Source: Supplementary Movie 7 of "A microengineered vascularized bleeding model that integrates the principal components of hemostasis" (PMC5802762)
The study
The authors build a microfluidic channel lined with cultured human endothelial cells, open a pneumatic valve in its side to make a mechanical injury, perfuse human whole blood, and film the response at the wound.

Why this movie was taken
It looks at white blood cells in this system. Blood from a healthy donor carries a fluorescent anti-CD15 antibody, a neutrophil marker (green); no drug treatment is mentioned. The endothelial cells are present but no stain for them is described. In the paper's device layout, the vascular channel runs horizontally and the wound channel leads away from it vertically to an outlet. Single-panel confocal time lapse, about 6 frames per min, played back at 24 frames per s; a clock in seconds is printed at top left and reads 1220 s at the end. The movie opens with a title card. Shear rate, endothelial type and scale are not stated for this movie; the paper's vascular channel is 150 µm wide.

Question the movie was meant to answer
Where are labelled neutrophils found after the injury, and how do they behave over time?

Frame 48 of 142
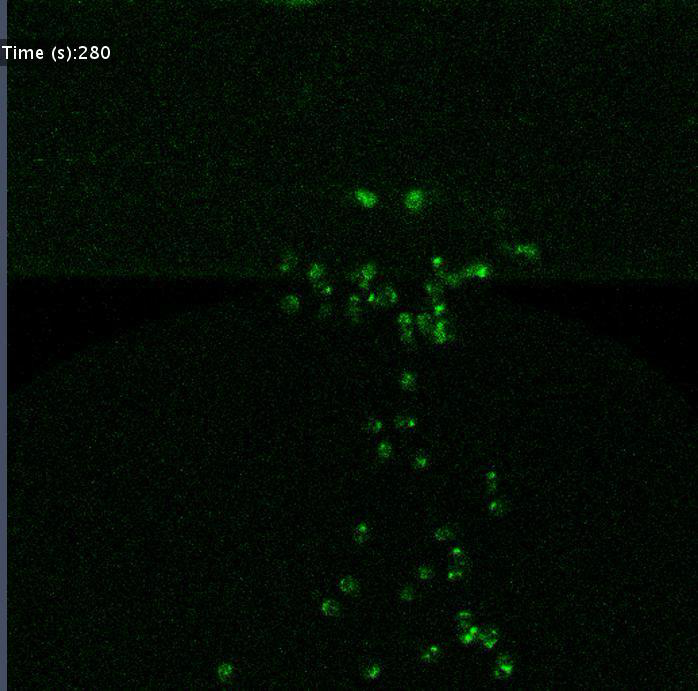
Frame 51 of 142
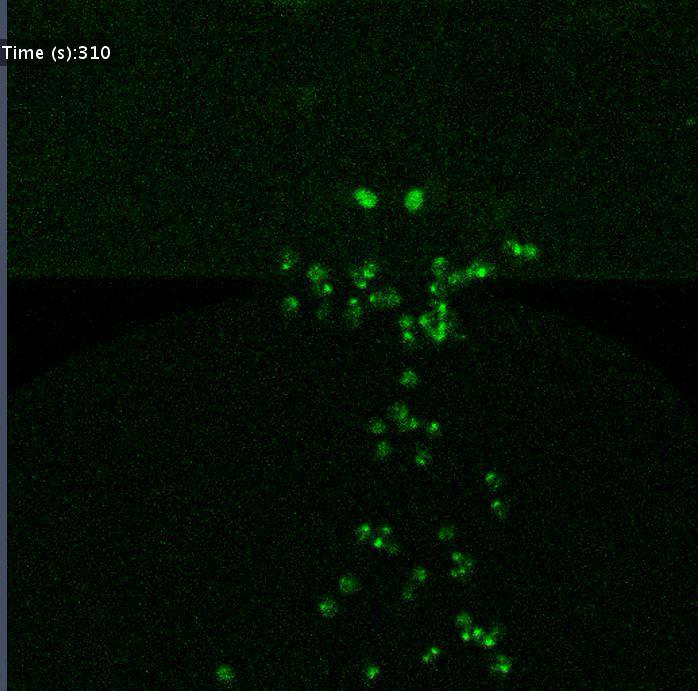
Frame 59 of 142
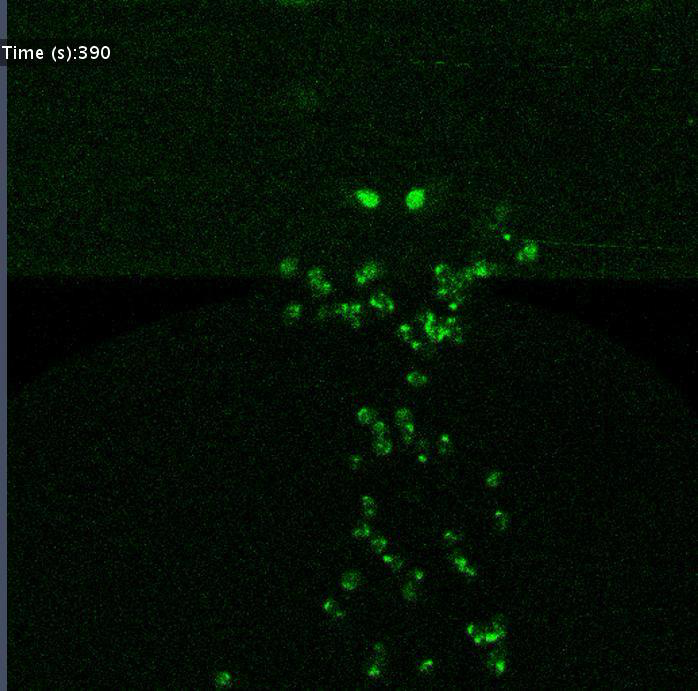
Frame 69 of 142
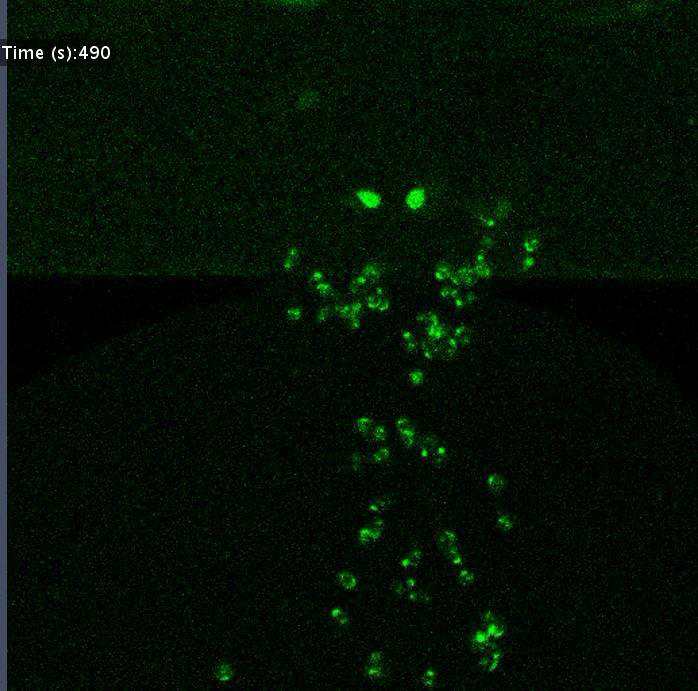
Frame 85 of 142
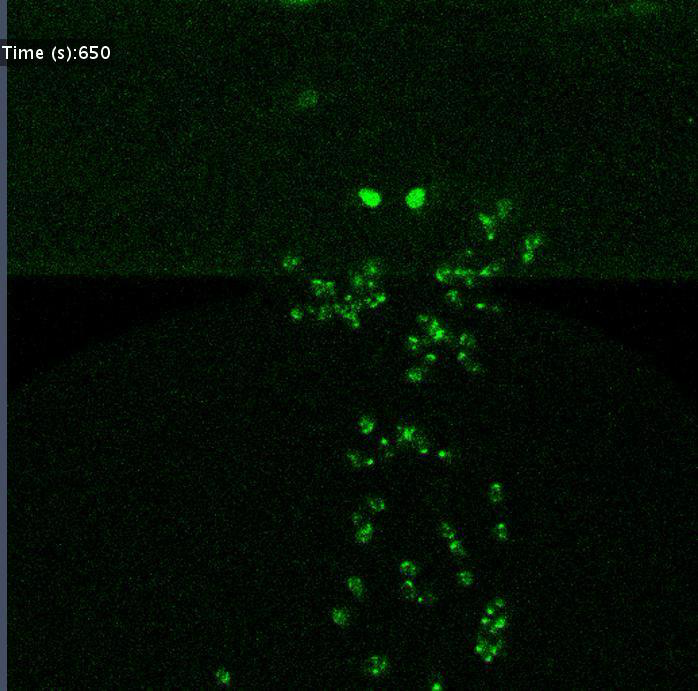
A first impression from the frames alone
Two neutrophils leave the rim for the flowing lumen and end beside the same brightening cell. Seen: one cell leaves the rim after about 320 s and a second after about 440 s; both end beside the fourth fixed lumen cell by about 620 s, at speeds the notes put near 7-10 µm per minute, and they stay near it. The path leads away from the wound and probably against vessel flow. Inference: if that brightening cell is damaged, this could be a tiny swarm, an attraction that competes with the wound. Two cells sharing a foothold is an equally available explanation.

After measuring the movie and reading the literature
Two neutrophils stop beside one brightening cell
In one filmed wound of a lab-made bleeding vessel, two of three white blood cells seen crawling from the wound lip into the vessel stopped beside one slowly brightening fixed cell, but three similar fixed cells drew no visitors, so attraction to damaged cells is not shown.

What could not be tested comes first: there is one wound, one focal plane, and no stain for fibrin, platelets, endothelium or cell death in this movie. The cause of the paths is therefore open.

The movement itself is real. Three cells crawl out on the vessel side of the lip; two of the three end beside the same fixed cell, S4, and the third turns back. Cell A leaves a cluster already vessel-side of the lip and travels 22.6 µm almost straight (0.96). Cell B buds from the rim at about 440-460 s and travels 14.7 µm (0.93) to where A had stopped. Their spots then lie 10-13 µm from the centre of S4 until the end, although the two tracks merge after about 780 s. Wall drift is 2 px or less. B made contact by about 750 s, not 620 s.

Streaks of passing cells slope the same way in 22 of 22 frames and reverse in the mirrored control. With a standard raster, blood flows left to right, as the paper draws it. Only A went upstream.

S4 is probably a damaged endothelial cell: it stays put and brightens from 270 s, as S1-S3 also do. This is inference.

The one available test of attraction came out against it. Of four fixed brightening cells, only S4 was visited. S1 and S2 brightened earlier and more, at about the same height above the wall, with 4-5 labelled rim spots per frame beneath them, yet drew none. The test is weak, because S1 and S2 sit above the opening, where footing may differ, and S3 is far away.

I favour a shared foothold. In other recordings torn, annexin V-positive endothelium runs from the lip into the vessel floor and such edges gather fibrin and platelets. Four measurements go against me: B headed within 9 degrees of S4, S4 brightened before A left, both cells stopped at touching distance, and the rough chance of both ending there is 0.04, although the pair was chosen after looking.

The paper reports crawling and its review file counts it outside the vessel; I found no mention of these paths. The nearest opened work shows CD15 cells crawling on and between thrombi (PMC10443630). Crawling against the flow and slowing on contact with necrotic tissue are known too. What remains new is only the place, in two cells at one wound. Replicates in 3D with fibrin, endothelial and membrane-leak labels would decide.

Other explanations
1. Tiny swarm or attraction to damaged cell S4 (about 20%). For: S4 began to brighten before A left; B's heading error 9 degrees; both stopped at touching distance; spots within 20 µm of S4 rose from 0 to 3.15 per frame (probably 2-3 cells, since one cell often shows two spots and S4's own edge may add some). Against: 0 of 3 other fixed cells were visited. S1 and S2 brightened earlier (half-maximum 280-290 s, against 670 s) and to saturation, at about the same height above the wall line, with 4-5 labelled rim spots per frame beneath them. A's heading missed S4 by 29 degrees. The negative is weak: S1 and S2 sit above the opening, where footing and flow may differ, and S3 is about 100 µm from the rim.
2. B followed A, by relay or along the same track (about 15%). For: B ended on A's spot. Against or missing: n = 1, and C did not follow.
3. Passive displacement by clot contraction (about 5%). For: the paper describes platelets moving against the flow, and the pair at (530,250) also shifted about 9 px towards the vessel. Against: A and B moved 41 and 27 px net and changed shape while that pair and the rim cell at (481,271) moved 5-9 px.
4. Chance or projection (overlaps the others). Uniform headings into the vessel half-plane give 0.36 (A) and 0.12 (B) of ending within 13 µm of S4, about 0.04 together. The pair was chosen after looking and the headings may not be independent. A single plane cannot show contact in depth.
5. Tracking or imaging artefact (under 5%).

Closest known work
Nearest, PMC10443630 (passages opened): human leukocytes, over 97% CD15-positive neutrophil-type, crawl on and around thrombi in a flow chamber at a mean 90 µm/h (1.5 µm/min) and regularly visit adjacent thrombi; platelet CXCL7 and CCL5 activate them. Same: CD15 cells crawling between adhesive islands. Differs: collagen without endothelium or wound, slower mean speed. Left as new: only the place, i.e. two cells beside one presumed damaged endothelial cell vessel-side of a bleeding wound.
PMC10503216 (passages opened): half of long-crawling neutrophils on inflamed endothelium go against the flow, needing ICAM2. Same: upstream crawling is ordinary. Differs: intact TNF-treated monolayer, no clot.
PMC7372224 (passages opened): zebrafish neutrophils slow abruptly on touching necrotic tissue or clustered neutrophils and then drive swarming. Same: stopping beside presumed dying cells. Differs: tissue wound, calcium signals and LTB4 synthesis examined, many cells.
PMC9038224 (passages opened): review; death of few cells can draw neutrophils directly unless macrophages cloak the lesion.
Search openings only: PMC8298094 (pioneer neutrophil), PMC7911484 (whole blood on fixed endothelium), PMC4504024 (reverse migration into the lumen).
Searches 25-28, 30-32, 37 and 38 showed no exact match in openly licensed papers.

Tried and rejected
Drift or focus jump (wall 2 px or less; rejected). Clot contraction as main cause (neighbours moved 5-9 px, A and B 41 and 27 px net). 'Against the flow' for both cells (true of A only). Damage attraction as a general rule (0 of 3 other fixed cells visited). A check used wrong coordinates for S1-S3 and let B's tracker stick to the rim; both were redone in a check and those a check values discarded. Spots within 13 px of a fixed cell were excluded in a check, since S1 and S2 edges were detected as spots; a visitor overlapping a fixed cell's core would be missed. The same count does find the visitors at S4, so it can detect a visit. Searching for repeats in other movies is impossible without a neutrophil label.

